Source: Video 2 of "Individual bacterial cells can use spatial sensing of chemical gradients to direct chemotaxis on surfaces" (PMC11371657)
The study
The authors use microfluidic devices, cell tracking and fluorescent reporters to ask how bacteria that move on surfaces by pili-based twitching sense chemical gradients.

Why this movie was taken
It is one of 16 fields of view from alternating-gradient experiments, used to follow cells that are stationary. The P. aeruginosa cells (PAO1, ΔpilT::pilT-yfp) carry a YFP fusion to PilT, the pili retraction motor; YFP epifluorescence is shown in white/grey. False-colour blue is dye marking the medium without succinate (0 mM); the undyed medium contains succinate (2 mM). The printed arrow points towards increasing succinate. The gradient runs across the channel and the experimenters switch its direction by 180°; flow is from top to bottom. Single panel, 63× objective, YFP about every 2.5 min; the printed clock runs from 0.0 to 47.5 min. The movie pauses at times, and the authors label selected cells. The scale bar is printed as "10 pixels", so its physical length is unsure.

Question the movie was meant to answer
Does the distribution of PilT–YFP within stationary cells change after the gradient is switched, and if so, how does it relate to the gradient direction?

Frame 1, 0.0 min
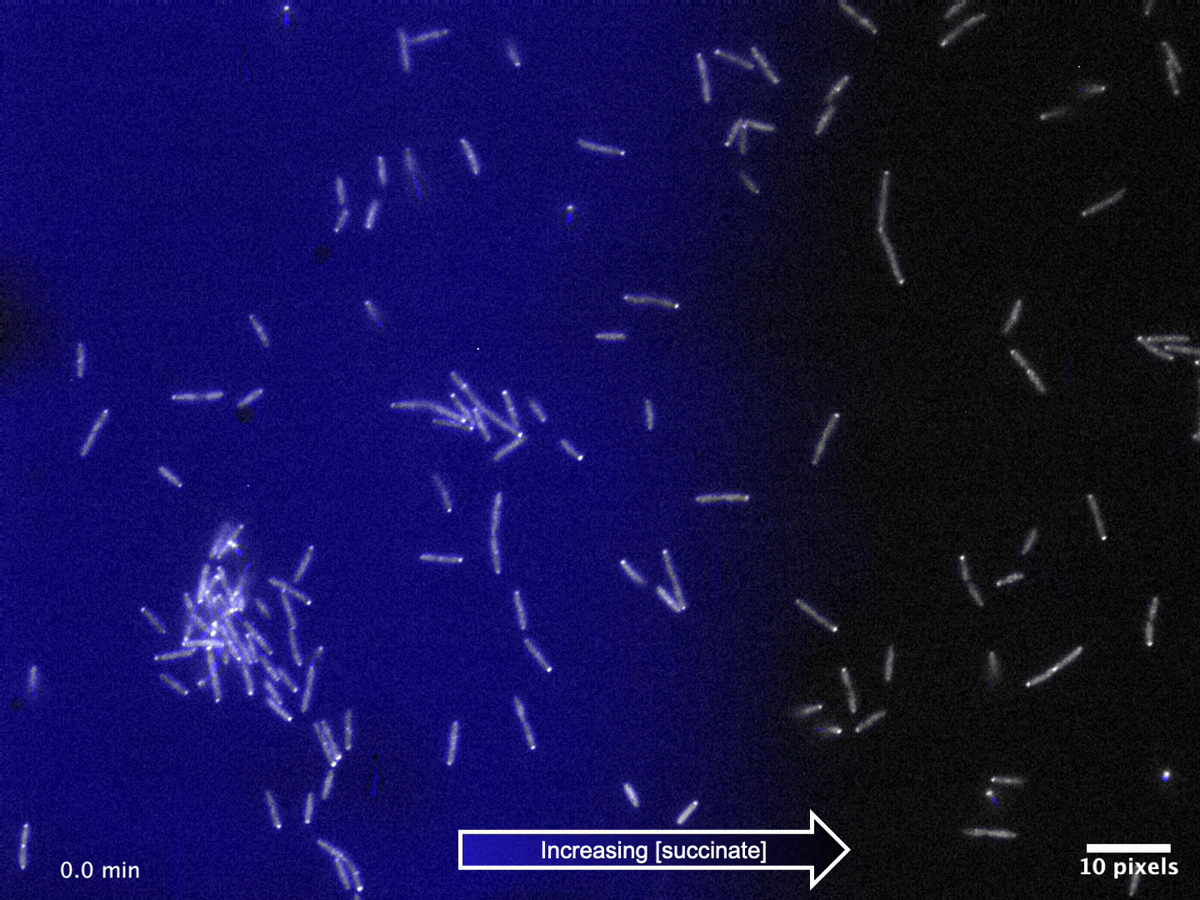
These are single rod-shaped P. aeruginosa cells attached to a surface, which they cross by twitching: type IV pili extend from a pole, grip the surface, and are pulled back in by the ATPase PilT, dragging the cell. Work elsewhere shows that PilB powers extension and that cells reverse by switching which pole deploys active pili, under control of the Pil-Chp signalling system. PilT–YFP therefore reports where the retraction motor gathers, though not whether pili are actually being pulled.

The experiment asks whether a cell that stays put moves its motor between poles when the succinate gradient, a carbon source, flips. Without displacement, any such shift would suggest that the cell compares concentrations along its own length rather than over time as it travels.

At the start, succinate rises from the dyed, succinate-free medium toward the undyed side. Most cells lie singly or in pairs, with one dense cluster on the low-succinate side. PilT–YFP is partly diffuse through the cytoplasm and partly in polar foci, often brighter at one pole. In the close-up, some bright poles point up-gradient and others down-gradient, so no common bias is obvious. One long cell also has a mid-cell focus, probably at a division site where new poles are forming. A single frame cannot show which cells are stationary.

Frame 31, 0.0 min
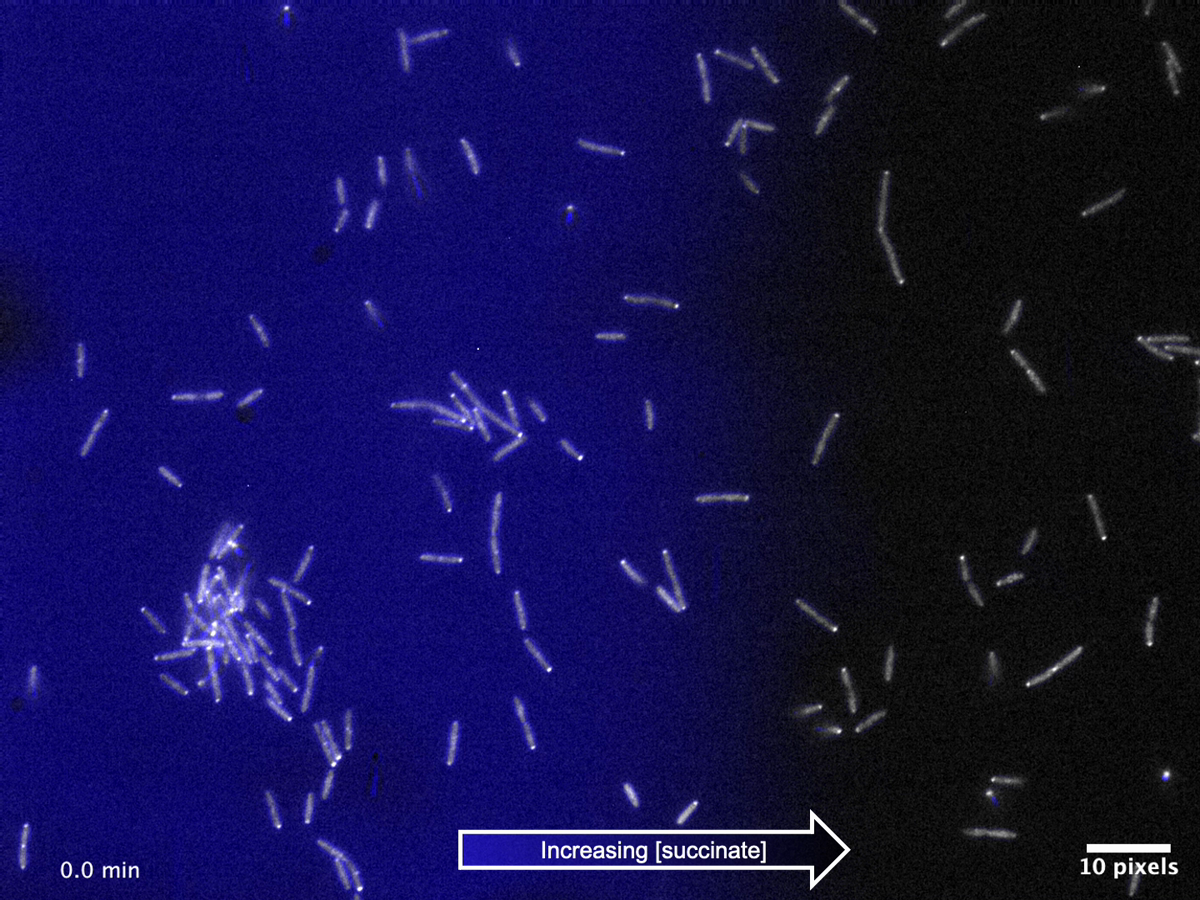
The cells have not had time to do anything: the clock is still at 0.0 min and every cell keeps the same position and PilT–YFP pattern, so this is a pause on the starting state. The lack of movement therefore does not show that any cell is stationary or that its motor distribution is stable.

The held view does show which cells will be most informative after the switch. Rods lying along the gradient near the edge of the dyed medium should experience the largest concentration difference between their two poles, while rods lying across it should experience almost none. Two such aligned cells carry their brighter PilT–YFP focus at the up-gradient pole, and another has foci of more similar brightness at both poles. These few cells give a baseline for later comparison, but do not establish a bias.

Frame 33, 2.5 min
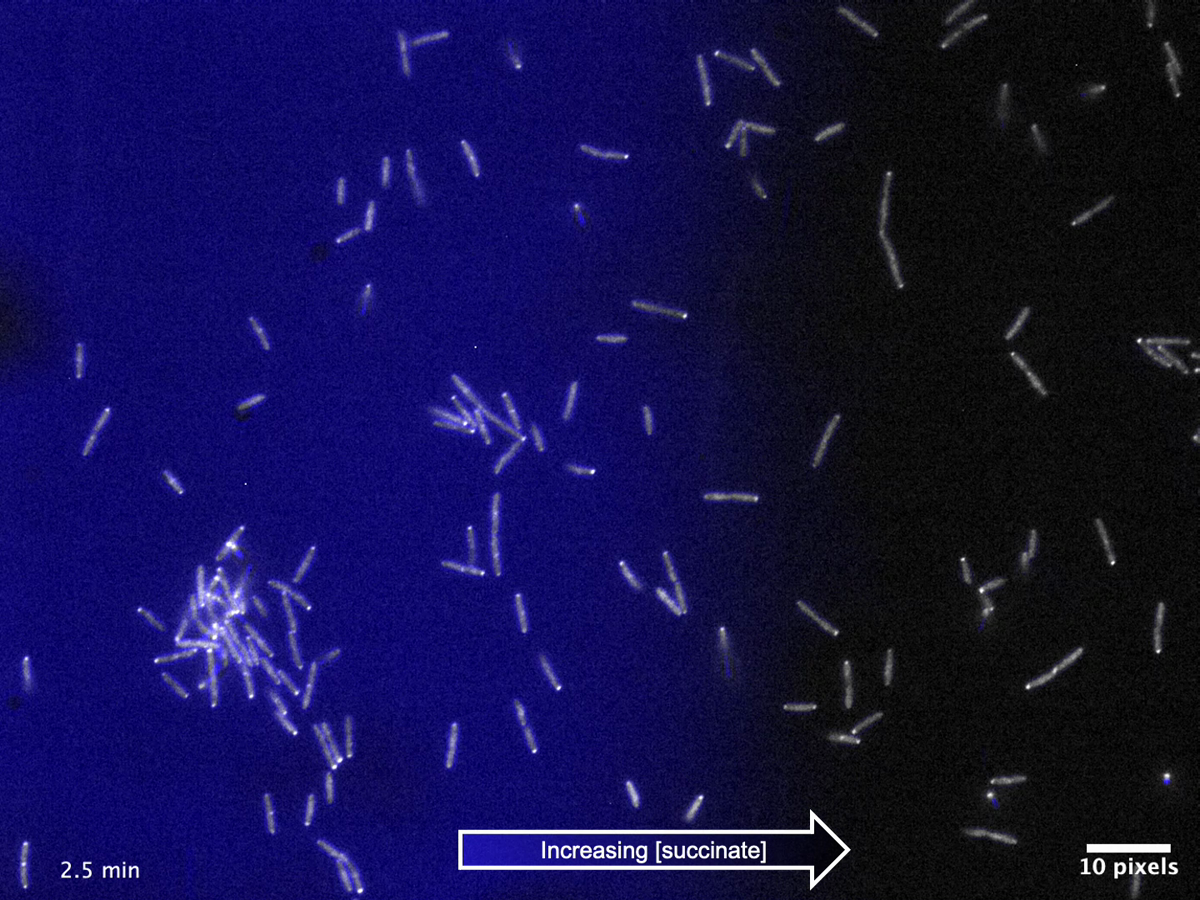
The population splits into cells that hold their place and cells that move or exchange with the flow, while the succinate gradient keeps its original direction. Most of the dense cluster and many isolated rods stay put, making them candidates for stationary cells, though 2.5 min is too short to be sure. Two rods lying along the gradient edge slightly up-gradient, by a fraction of a body length, consistent with slow twitching. A long rod leaves the small cluster, another disappears from the low-succinate side, and new rods appear nearby. Detachment and settling probably explain these changes better than twitching, which is usually slow, but the sampling is too sparse to tell.

A short rod beside the small cluster swings round and shifts, yet keeps its bright PilT–YFP focus at the same, up-gradient pole. Its motor stays polarized as the body reorients, so a change of pose alone need not redistribute PilT. No consistent pole-to-pole switch appears in the stationary rods, which extends the pre-switch baseline.

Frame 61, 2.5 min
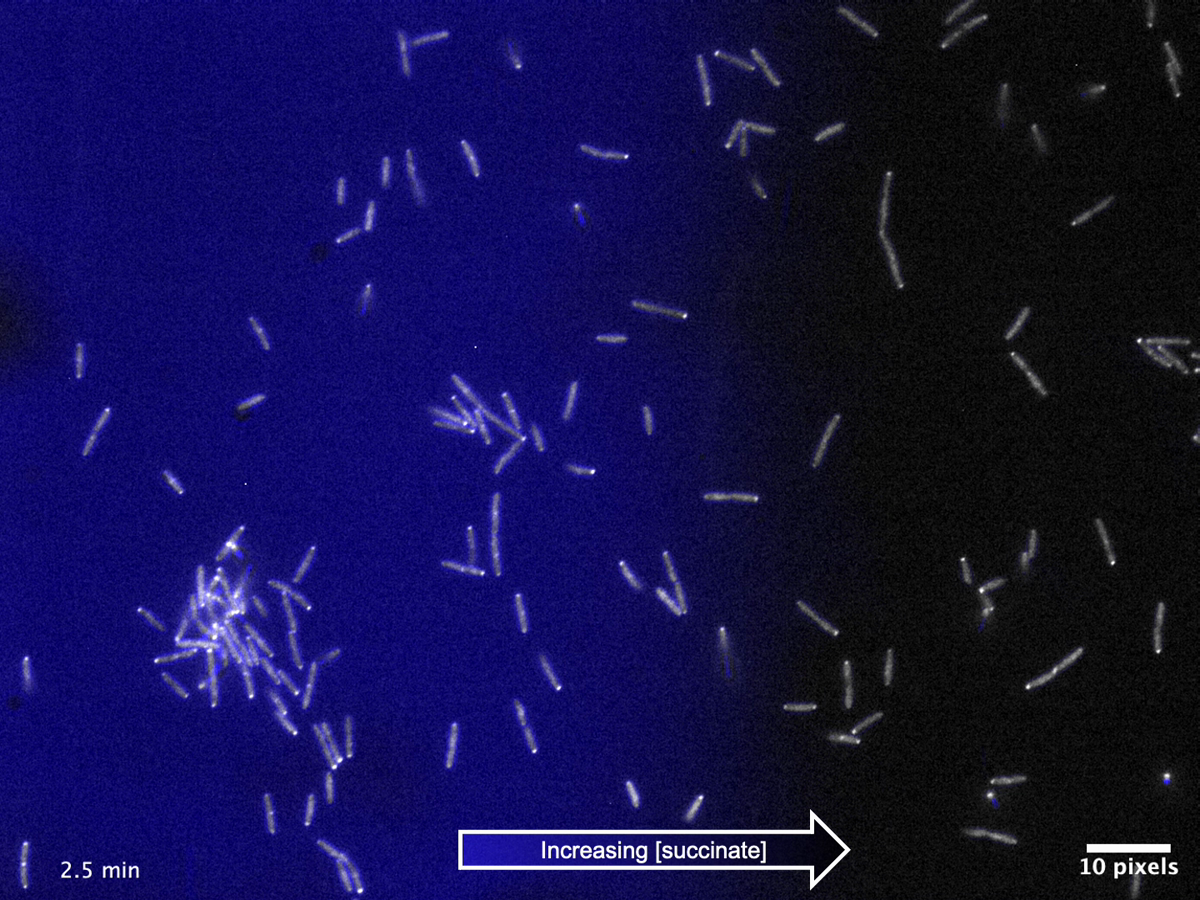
The cells have no time to act here: the clock holds at 2.5 min, and every rod keeps its position and PilT–YFP pattern. This is another pause, so it adds no evidence that any cell is stationary or that its motor distribution is stable. The succinate gradient has not yet been switched.

The held view does show one way cell division could complicate the reading of polarity. On the high-succinate side, a long rod bends sharply at its middle, probably because two daughter cells are still joined end to end or have just separated. Its clearest PilT–YFP focus lies at one outer tip, with weaker signal at the bend. If these are two daughters, each has an old outer pole and a new inner one, so unequal foci could reflect pole age as well as the gradient. A change within the same cell after the switch would therefore be stronger evidence than asymmetry now.

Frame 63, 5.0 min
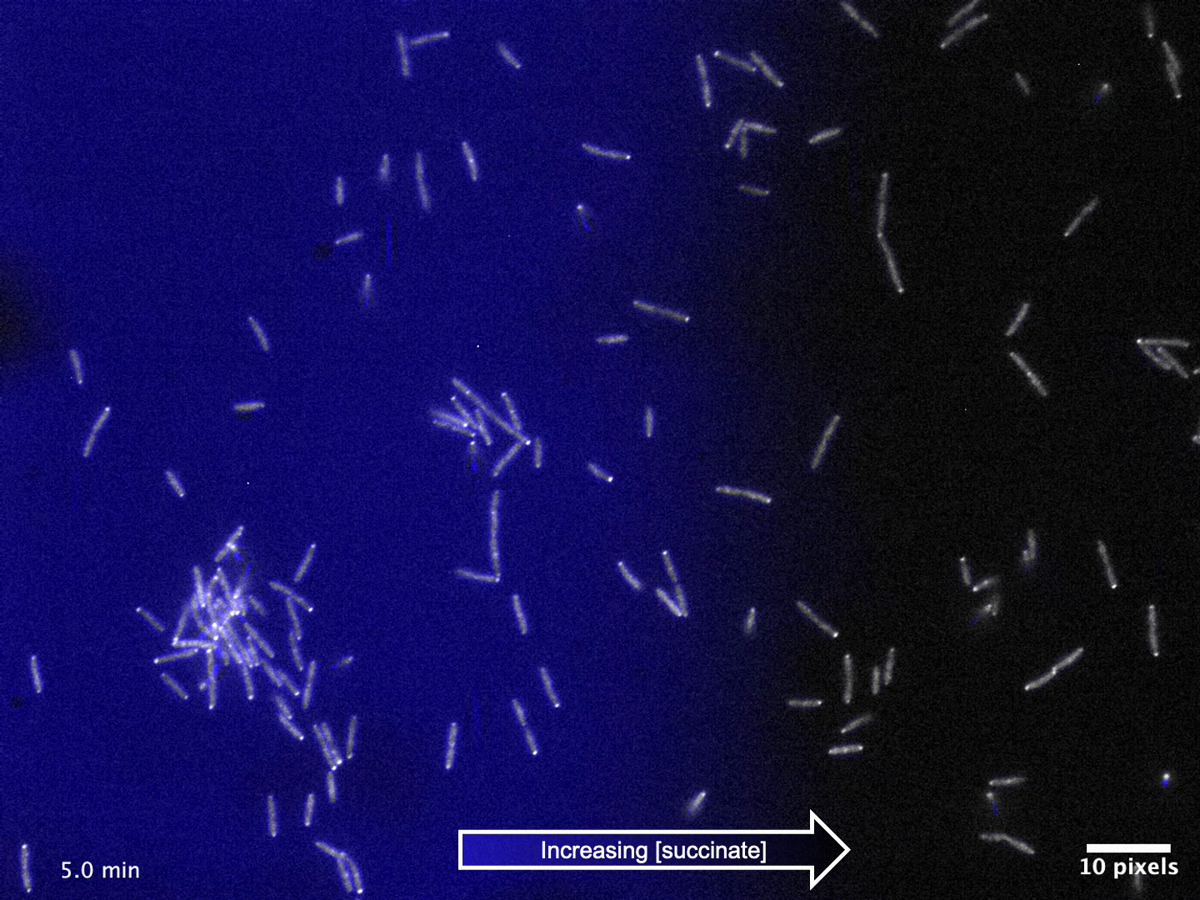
The cells that crawl here lead with the pole richest in PilT–YFP, as expected if the retraction motor works where pili are pulling. Near the small cluster, a short rod advances up-gradient by about half its length or more with its bright focus at the front. Another slides the same way until its bright pole meets a long neighbour. A rod at the dye edge also advances up-gradient, but has foci at both poles, so motor asymmetry is not a strict guide to movement. A few cells cannot establish chemotaxis.

Many neighbours stay put for a second interval, strengthening the case that they are stationary. One diagonal rod keeps its brighter up-gradient focus, while a joined, probably dividing pair keeps its pattern; no clear pole-to-pole switch appears while the gradient remains unswitched. Several other rods vanish between frames, probably by detaching into the flow, and some blurred rods appear to swing from one anchored pole, so displacement alone need not mean twitching.

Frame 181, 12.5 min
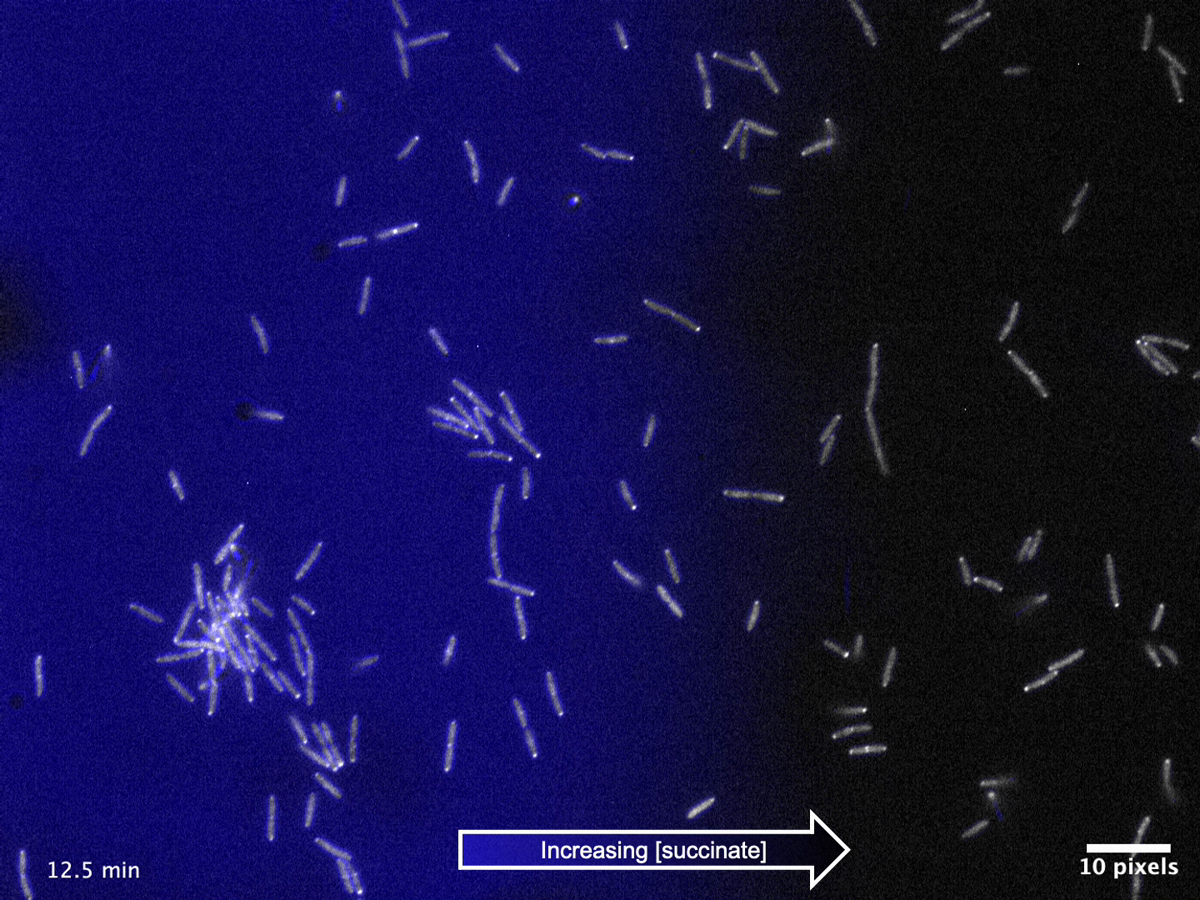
The population is growing as well as crawling, and division is now reshaping the candidates for stationary cells. A rod on the high-succinate side splits into two overlapping daughters almost in place, and two others kink at their middles, probably as their new poles separate. These poles complicate tracking, because a focus at the end of a fresh daughter need not have been moved there from the opposite pole.

Three crawlers strengthen the link between PilT–YFP and the leading pole: the rod that met its long neighbour slides past it by most of a body length, a short rod beyond the small cluster advances as it turns, and one at the dye edge moves more slowly. All travel up-gradient with a bright focus in front.

The bent, joined pair is no longer stationary: it shifts more than a length downstream, late and quickly, so flow probably contributes. Many other rods hold still without a clear pole switch, extending the baseline while the gradient remains unreversed.

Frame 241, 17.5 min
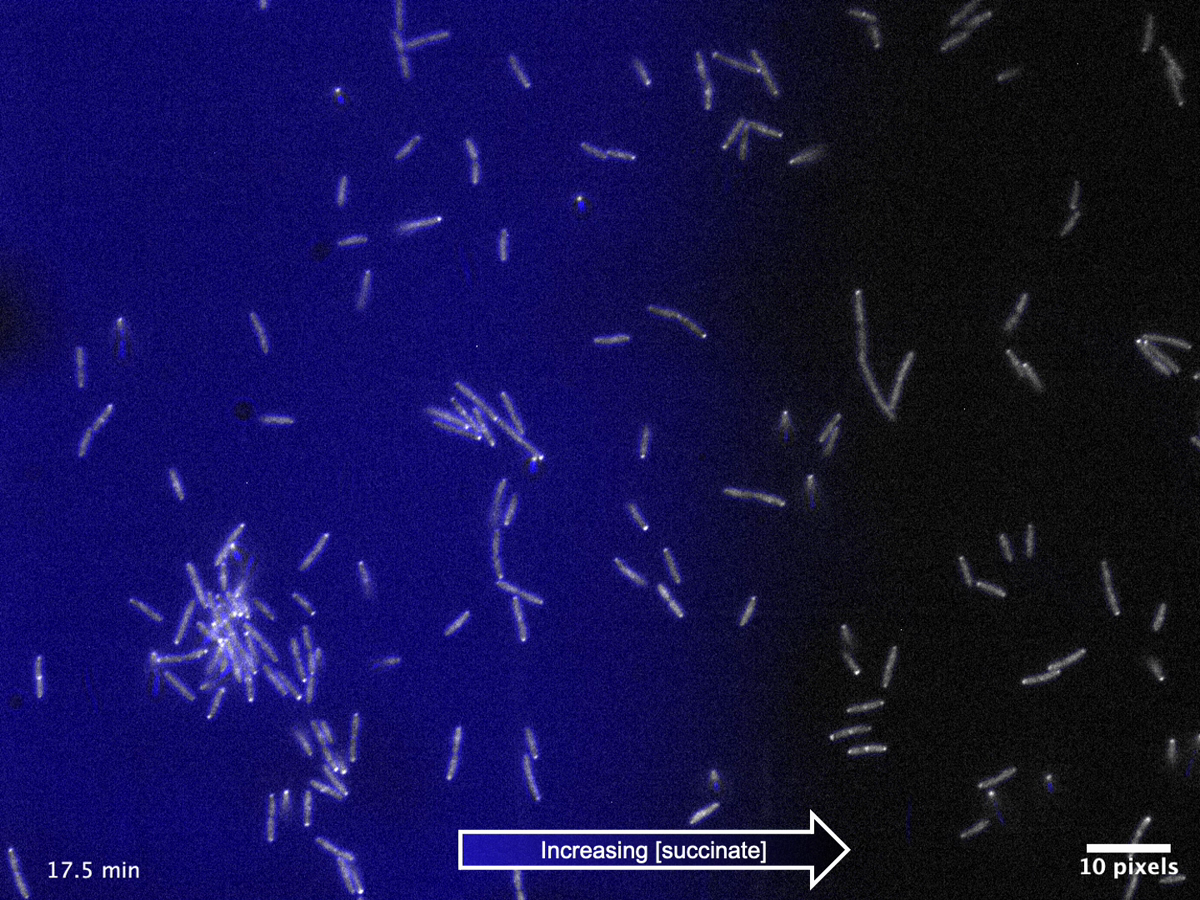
The surface cells now pull against the flow as well as along the gradient. The bent pair, earlier displaced downstream, climbs upstream in two steps, by nearly one cell's length in total, with its clearest PilT–YFP focus at the leading tip. Flow cannot carry it that way, so pili retraction is the likely force, as in upstream twitching known from other work. A third rod has joined its trailing end.

One low-succinate rod advances up-gradient by about half a length, bright pole first, but a short rod below the small cluster slips down-gradient, so direction is mixed.

Growth continues: a kinked rod has become two overlapping daughters, and two side-by-side rods separate. Near the gradient edge, other cells now hang by one bright pole with the body trailing downstream out of focus, which could exaggerate their polarity. Several flat rods stay put without a clear pole switch; the gradient is still unreversed.

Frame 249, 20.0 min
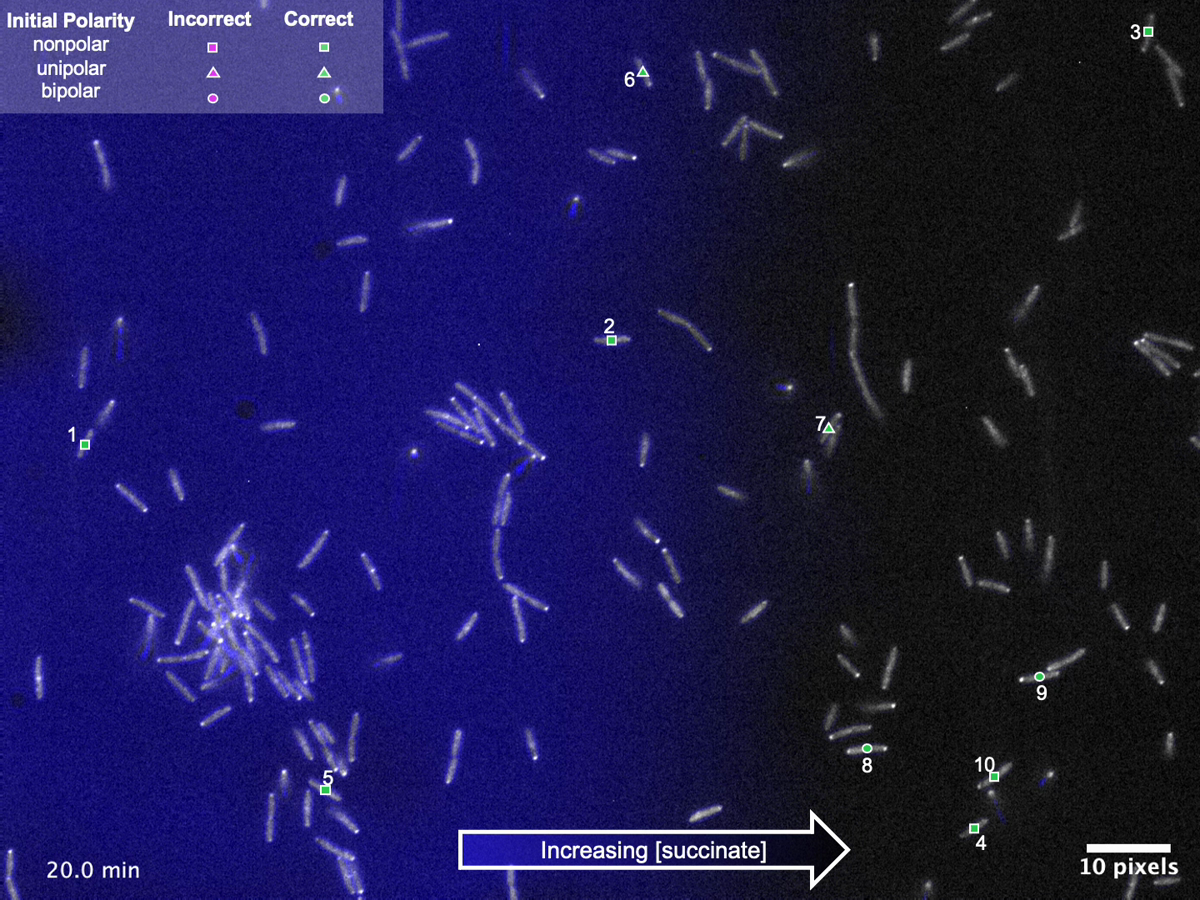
The labelled rods are the authors' stationary candidates, caught before the switch, and their PilT–YFP starts out differently: six are classed nonpolar, two unipolar and two bipolar. Cell 2, lying along the gradient, has no dominant focus, whereas cells 8 and 9 have motor at both ends. Nonpolar cells are useful because a focus forming later would mean recruitment, not only transfer between poles. All ten are marked "correct", probably an assessment of their later response to the reversal; nothing visible yet tests it, as the gradient still points the same way.

Cell 1 has just separated from its sister, which keeps a bright outer pole while its inner end lifts out of focus. Cell 1's nonpolarity could therefore reflect recent division as well as the gradient. A long high-succinate rod also becomes two cells.

Nearby, a low-succinate crawler advances slightly up-gradient, bright pole first. The upstream-climbing pair loses its third rod and straightens.

